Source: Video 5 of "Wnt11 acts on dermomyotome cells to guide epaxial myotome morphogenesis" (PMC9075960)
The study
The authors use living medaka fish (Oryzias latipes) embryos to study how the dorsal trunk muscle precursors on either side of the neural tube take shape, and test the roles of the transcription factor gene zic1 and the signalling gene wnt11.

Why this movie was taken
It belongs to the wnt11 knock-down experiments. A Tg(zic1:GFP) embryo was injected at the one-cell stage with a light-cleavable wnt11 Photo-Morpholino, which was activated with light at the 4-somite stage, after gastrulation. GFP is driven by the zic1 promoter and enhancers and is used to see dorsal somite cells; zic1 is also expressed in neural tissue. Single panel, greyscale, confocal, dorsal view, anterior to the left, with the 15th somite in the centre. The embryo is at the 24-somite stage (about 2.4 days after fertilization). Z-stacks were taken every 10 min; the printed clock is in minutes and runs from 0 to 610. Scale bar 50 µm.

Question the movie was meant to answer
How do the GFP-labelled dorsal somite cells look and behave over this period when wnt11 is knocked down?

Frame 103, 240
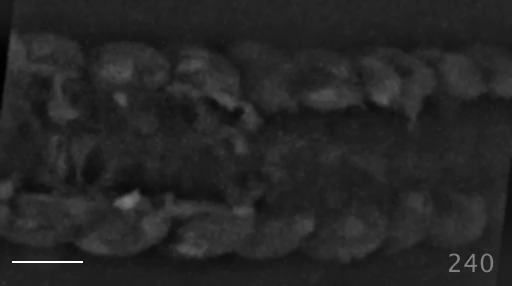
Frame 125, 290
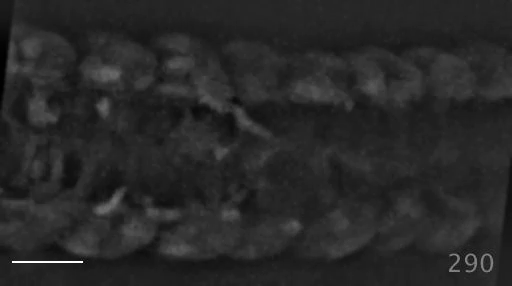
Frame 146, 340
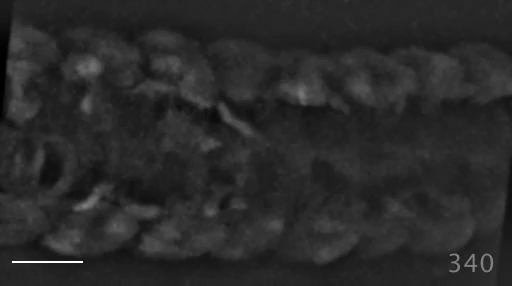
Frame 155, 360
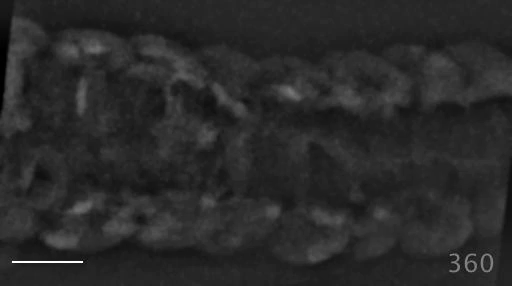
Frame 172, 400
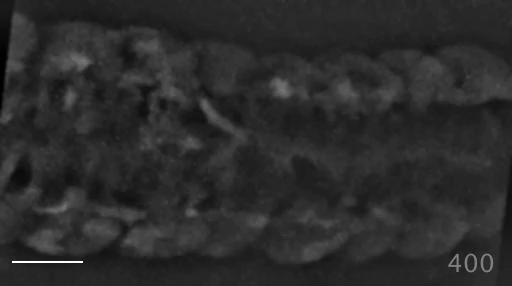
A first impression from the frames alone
A single edge cell holds an oblique, backward-pointing reach for over five hours despite the wnt11 knock-down. Seen: from about 260-290 min a lumpy process straightens into a strand. It keeps the same inward-and-backward slant to 610 min, at about 30-50 µm, while neighbouring edge cells flatten or make short-lived points. Inference: reduced Wnt11 may lower the chance that a cell enters the long-reach state without shortening that state once entered. The constant oblique angle could also mean that Wnt11 loss alters direction, or that the cell follows a local track such as a somite-boundary matrix. An escaper cell with little morpholino activation is also possible.

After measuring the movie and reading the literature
One long-lived oblique cell in a wnt11-depleted fish
In one medaka embryo with reduced Wnt11, a single elongated cell beside a trunk muscle block stays slanted backward over the neural tube for about five and a half hours; slanted cells in one normal embryo point the same way and also last for hours, though the one followed longest changed its angle much more, so no effect of losing Wnt11 can be read from it.

In normal medaka, dermomyotome cells at the dorsal edge of each somite send large protrusions over the neural tube. The paper reports that wnt11 knock-down makes these later, fewer and shorter. The first reader saw one strand in the knock-down embryo holding an oblique reach for over five hours.

Two things cannot be tested here: what the cell is, because there is no membrane or lineage label, and whether Wnt11 affects lifetime, because there is one knock-down movie and one such strand, still present when the movie ends.

The strand is real. It is found at 34 of 34 time points from 280 to 610 min, mostly 20-37 µm long, at 39 ± 5° in the image. It slides with the neighbouring somites and keeps its place among them, as one stationary cell would.

Two parts of the description change. The angle is constant only in the picture: the somite row tilts, and the angle to it falls from about 27° to 19°. And from 240 min a dark gap separates the process into two; the compact distal part becomes the strand. It may be a spindle cell at the somite corner rather than the arm of an edge cell.

The backward direction is not special to this embryo. An automatic search found oblique objects pointing backward rather than forward in 52 of 57 detections in the knock-down and 76 of 77 in the wild type. These are repeated detections of few cells, one embryo each, so they speak only against a gross change in direction. Hours-long slanted cells also occur in the wild-type movie: two hand-picked cells, measured at 30 and 15 successive time points.

One measurement goes the other way. The wild-type cell followed longest did not hold its slant: it swung from about 64° to 20° against its row and was oblique (20-70°) at 20 of 30 points, while the knock-down strand drifted far less. Steadier reach after knock-down is therefore possible, but it is one chosen cell against another.

No escaper cell is needed, since morphants keep about five large protrusions per five somites against about nine. A chick study likewise found very few lip cells still moving over the neural tube after Wnt11 silencing. A sclerotome cell remains a rival.

Deciding experiment: mosaic membrane and lineage label in several control and knock-down embryos, scoring start rate, lifetime and angle to the local somite edge separately.

Verdict: a real, partly misdescribed strand, probably of an ordinary kind; a Wnt11 effect on persistence or steadiness is neither shown nor excluded.

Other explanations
1. Non-dermomyotome cell at the somite cleft (sclerotome or crest), about 17%. For: spindle shape, gap from 240 min, the paper marks sclerotome cells beside the neural tube, zebrafish tenocytes send long processes between somites. Against: it continues a somite-edge process before 250 min. Test needed: lineage label.

2. Wnt11 loss lowers entry into the long-reach state without shortening it, or makes it steadier: about 10%. For: one strand lasting at least 330 min with steadier angle than one wild-type cell. Against: n = 1 against 1, hand-picked, right-censored; no lifetime distribution.

3. Wnt11 loss changes which way cells point: about 3%. Against: same direction in both embryos. A change of exact angle is untested.

4. Local track such as boundary matrix: not separable from 1; no matrix label. About 2%.

5. Escaper cell with little morpholino: about 2%; untestable here and not needed, as morphants retain large protrusions.

6. Projection artefact: about 1%. It outshines its surroundings at every point and moves with the somites. A pale line beyond its tip after about 450 min looks neural and should not be added to its length.

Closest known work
PMC9075960 (source; opened): same cells and movie. Same: fewer but not zero large protrusions after knock-down; later delamination. Differs: no lifetime or angle; 'shorter' (and 'transient' for Da) does not fit this one cell. What is left as new is only that one strand's duration (at least 330 min), steady image angle and early gap.

PMC3966816 (opened, passages): chick Wnt11 silencing leaves very few dorsomedial-lip cells moving above the neural tube. Same: few remain. Differs: species, dermal fate, no protrusion lifetime.

PMC6235400 (opened, passages): zebrafish sclerotome-derived tenocytes with long processes between somites; bears on identity; no Wnt11 test seen.

PMC6365057 (abstract only): non-canonical Wnt signalling in mesendoderm migration called permissive; analogy.

Garriock and Krieg 2007 (Xenopus), cited by the source; not opened.

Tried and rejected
Repeated frames inflating n: reduced to 62 time points. Migration: the strand slides with the somites. Constant angle to the somite row: rejected. Knock-down-specific direction: not supported by the automatic count. 'Wild-type cell keeps the same slant throughout': I first held this; measurement came out against it and it is withdrawn. Mitosis at 260 min: two daughters not shown. Da: lower-edge detection locked on the midline or melanophore, so its counts (4 posterior, 1 anterior) are discarded. Da strand: not accepted, may be neural. Video 3: too dense.

